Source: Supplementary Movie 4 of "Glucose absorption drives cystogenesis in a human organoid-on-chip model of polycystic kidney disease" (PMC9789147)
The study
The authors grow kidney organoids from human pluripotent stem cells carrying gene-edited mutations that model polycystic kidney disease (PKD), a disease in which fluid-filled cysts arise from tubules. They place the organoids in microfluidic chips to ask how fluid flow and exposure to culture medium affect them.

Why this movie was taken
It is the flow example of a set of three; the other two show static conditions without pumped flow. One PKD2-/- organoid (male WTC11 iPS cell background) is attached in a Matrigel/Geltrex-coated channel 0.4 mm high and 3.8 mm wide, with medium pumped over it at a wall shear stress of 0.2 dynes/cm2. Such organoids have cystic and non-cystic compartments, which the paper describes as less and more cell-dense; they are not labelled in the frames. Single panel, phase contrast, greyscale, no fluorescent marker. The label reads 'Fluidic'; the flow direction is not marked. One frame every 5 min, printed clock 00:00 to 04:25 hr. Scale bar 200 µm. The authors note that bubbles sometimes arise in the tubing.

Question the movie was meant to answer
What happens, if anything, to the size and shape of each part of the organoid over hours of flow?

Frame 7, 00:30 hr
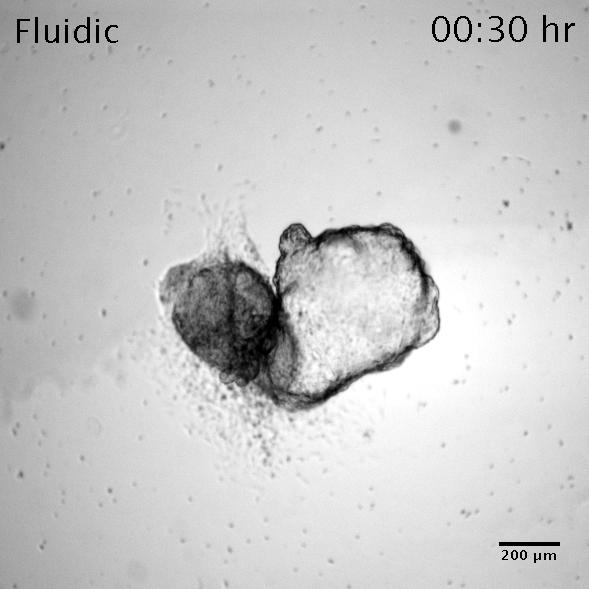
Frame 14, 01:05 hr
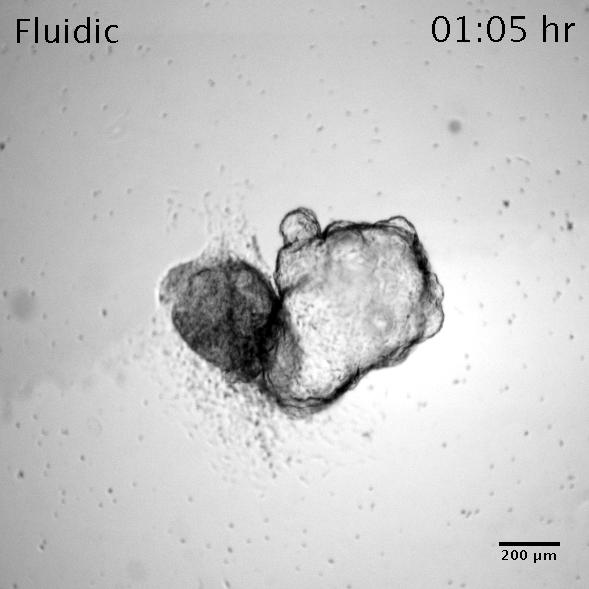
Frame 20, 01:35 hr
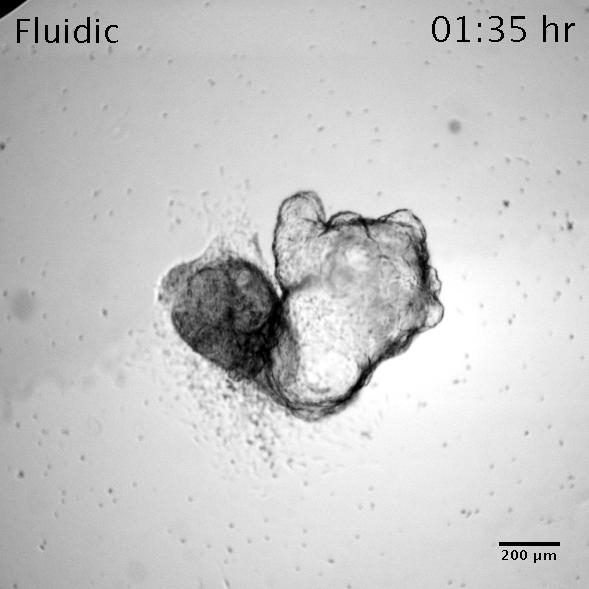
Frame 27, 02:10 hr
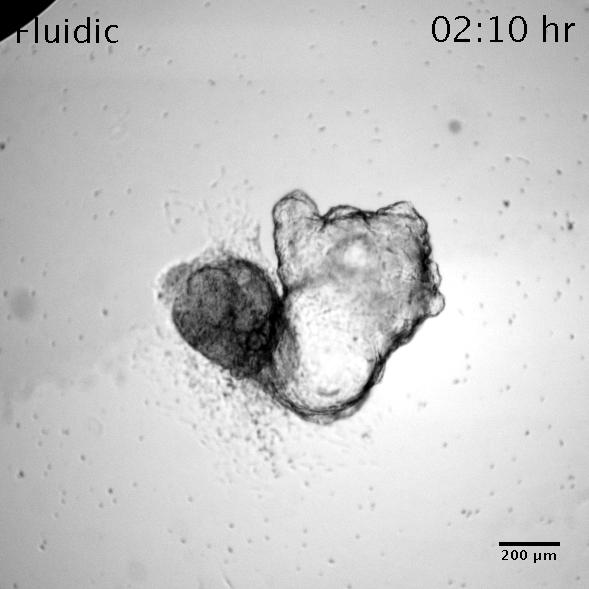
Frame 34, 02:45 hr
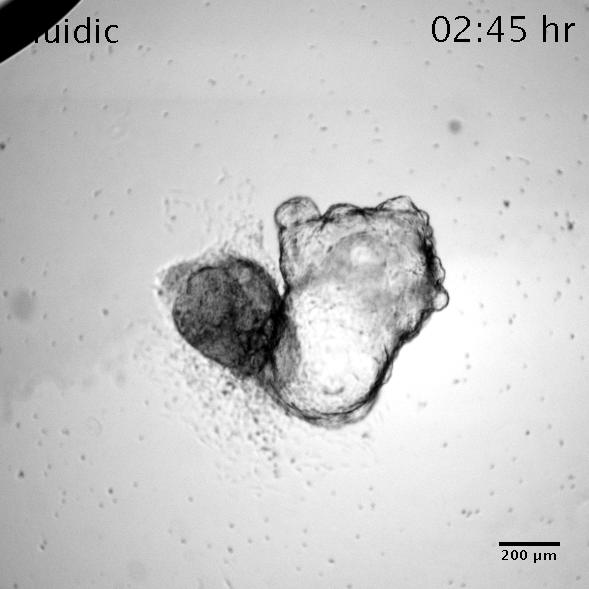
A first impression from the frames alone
Epithelium wrinkles and stays wrinkled while the cyst's outline expands. Frames: a nearly smooth wall becomes scalloped by 00:30, and the far wall still carries a row of wrinkles tens of µm apart at 04:25, although projected area has grown by about half. Established knowledge: pure pressure inflation of a uniform closed sheet should smooth it. Inference: wall area may be added or released faster than volume (cell flattening, unfolding of a tall epithelium), contractile or matrix-bound stripes may pin the wall between yielding patches, or the footprint may be spreading under a low ceiling.

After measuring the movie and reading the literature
Growing kidney cyst wall turns bumpy under flow
In one kidney-organoid cyst filmed under flow for over four hours, the outline grew by half while its wall broke into irregular bumps and folds that kept changing, with a smoother out-of-focus bulge finally standing outside the folded part.

Needed but impossible here: cyst height, wall area in 3D, and any marker or perturbation of what holds the wall. So cause is untested, and everything below describes one cyst.

A fluid-filled cyst on a PKD2-/- kidney organoid enlarges under flow and its wall becomes bumpy. Projected area rises 1.51-fold in 4.4 h with no appreciable drop, while the dense part hardly changes. Upper-wall roughness rises from 1.8 µm to about 11 µm rms by 01:35. Focus shifts during the first 20 minutes, when bumps first appear, but roughness keeps climbing for over an hour with focus steady.

Whether the wall 'stays wrinkled' depends on what is measured. The silhouette at the far wall is roughest near 02:20 and less so, though still rough, later. The in-focus wall line there is as rough at 04:25 as at 01:05, in a noisy trace, which supports the first reader. The lower wall hardly smooths. Individual folds do not persist: the pattern at 00:30 does not predict that at 04:25. In the last frame a smoother, out-of-focus bulge stands about 50 µm outside the wrinkled row, so one focal plane does not describe the whole wall.

Movement is uneven. From 00:30 to 02:10 a third of the measured outline retreats by more than 10 µm while the rest advances or holds; later all advances. I favour patchy yielding of a partly tethered wall (about 45%). The paper's SMA/laminin layer in some cysts and tubular infolds make tethers plausible, but remodelling of the folds counts against stable tethers. Hidden volume loss and refilling is close behind (about 30%): a fold crosses the roof and fades. Movie 3 shows a sudden deflation, but its measured roughness did not jump, so it does not settle the matter. The premise that inflation smooths a closed sheet applies to a uniform sheet at rising volume; neither condition is shown.

Repetition is weak: 1 of 2 other flow movies. Movie 1 scallops by eye but not by measurement. Movie 5 expands with a mostly smooth wall, so wrinkling is not required for expansion.

The source paper, the only one I opened, reports growth and deflation and prints this organoid's end shape in Fig. 2b. I found no account of wall wrinkling in the parts read. What is left as new is a measured description of roughness and uneven movement in one cyst.

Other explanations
(1) Hidden volume loss or roof collapse with lateral spreading, then refilling (about 30%). FOR: a third of the outline retracts; a grey fold crosses the roof from about 01:00 to 03:20 and fades; an overhang at the right fades early and a larger one returns after frame 43. AGAINST: footprint never falls appreciably; the early overhang change coincides with a focus shift. The Movie 3 deflation (whole-organoid area 413,000 to 332,000 µm2 in one step) shows that cysts can deflate suddenly, but measured roughness did not jump afterwards (4.5 before, 4.3-4.7 for about an hour after, then 5.0-5.5 during regrowth), so it is not a clean positive control. (2) Flattening under the 0.4 mm ceiling (about 10%): the cyst is about 500 µm wide; contact not shown. (3) Wall area added faster than volume, by cell flattening or unfolding (about 8%): outline length rises 28% against 22.7% for the square root of area, a small excess; smoothed tortuosity returns from about 1.18 to 1.074, near its starting 1.069, which does not favour net excess outline length at the end. (4) Contractile stripes (about 4%): not testable. (5) Focus or projection alone (about 3%): contributes to frames 1-5 and to the final far wall.

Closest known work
Nearest paper opened: PMC9789147 (the source). Same cysts, growth and deflation; left as new is only the description and measurement of wall roughness, its remodelling and the uneven inward/outward movement, in one cyst. Not opened (titles and abstract openings only): PMC8664257, Hydra spheroid inflation-deflation cycles; PMC12807866, pressure and lumen shape in pancreatic organoids; PMC10997591, electrically driven inflation of hollow kidney and gut tissues; PMC12164025, bulged versus budded intestinal organoid states. These are leads about pressure and tissue shape; I did not test whether any shows wrinkling.

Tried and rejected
Stable pinning of the same wrinkles from 00:30 to 04:25: tested, not supported. Uniform spreading: a third of the outline first moves inward. General smoothing late in the movie: not supported, since the in-focus far-wall line is as rough at frame 54 as at frame 14. Movie 3 as positive control for wrinkling after deflation: roughness did not jump. Failed measures: polar halo width (replaced by crops and row profiles in a check, whose median stays 7-13 µm and maxima are patchy); masks at -30 and -40 leak in several frames; Movie 1 contour loosened by phase halo; Movie 3 roughness undefined in frames 115-118. Literature search was word-based and limited; classical epithelial-buckling papers were not retrieved.

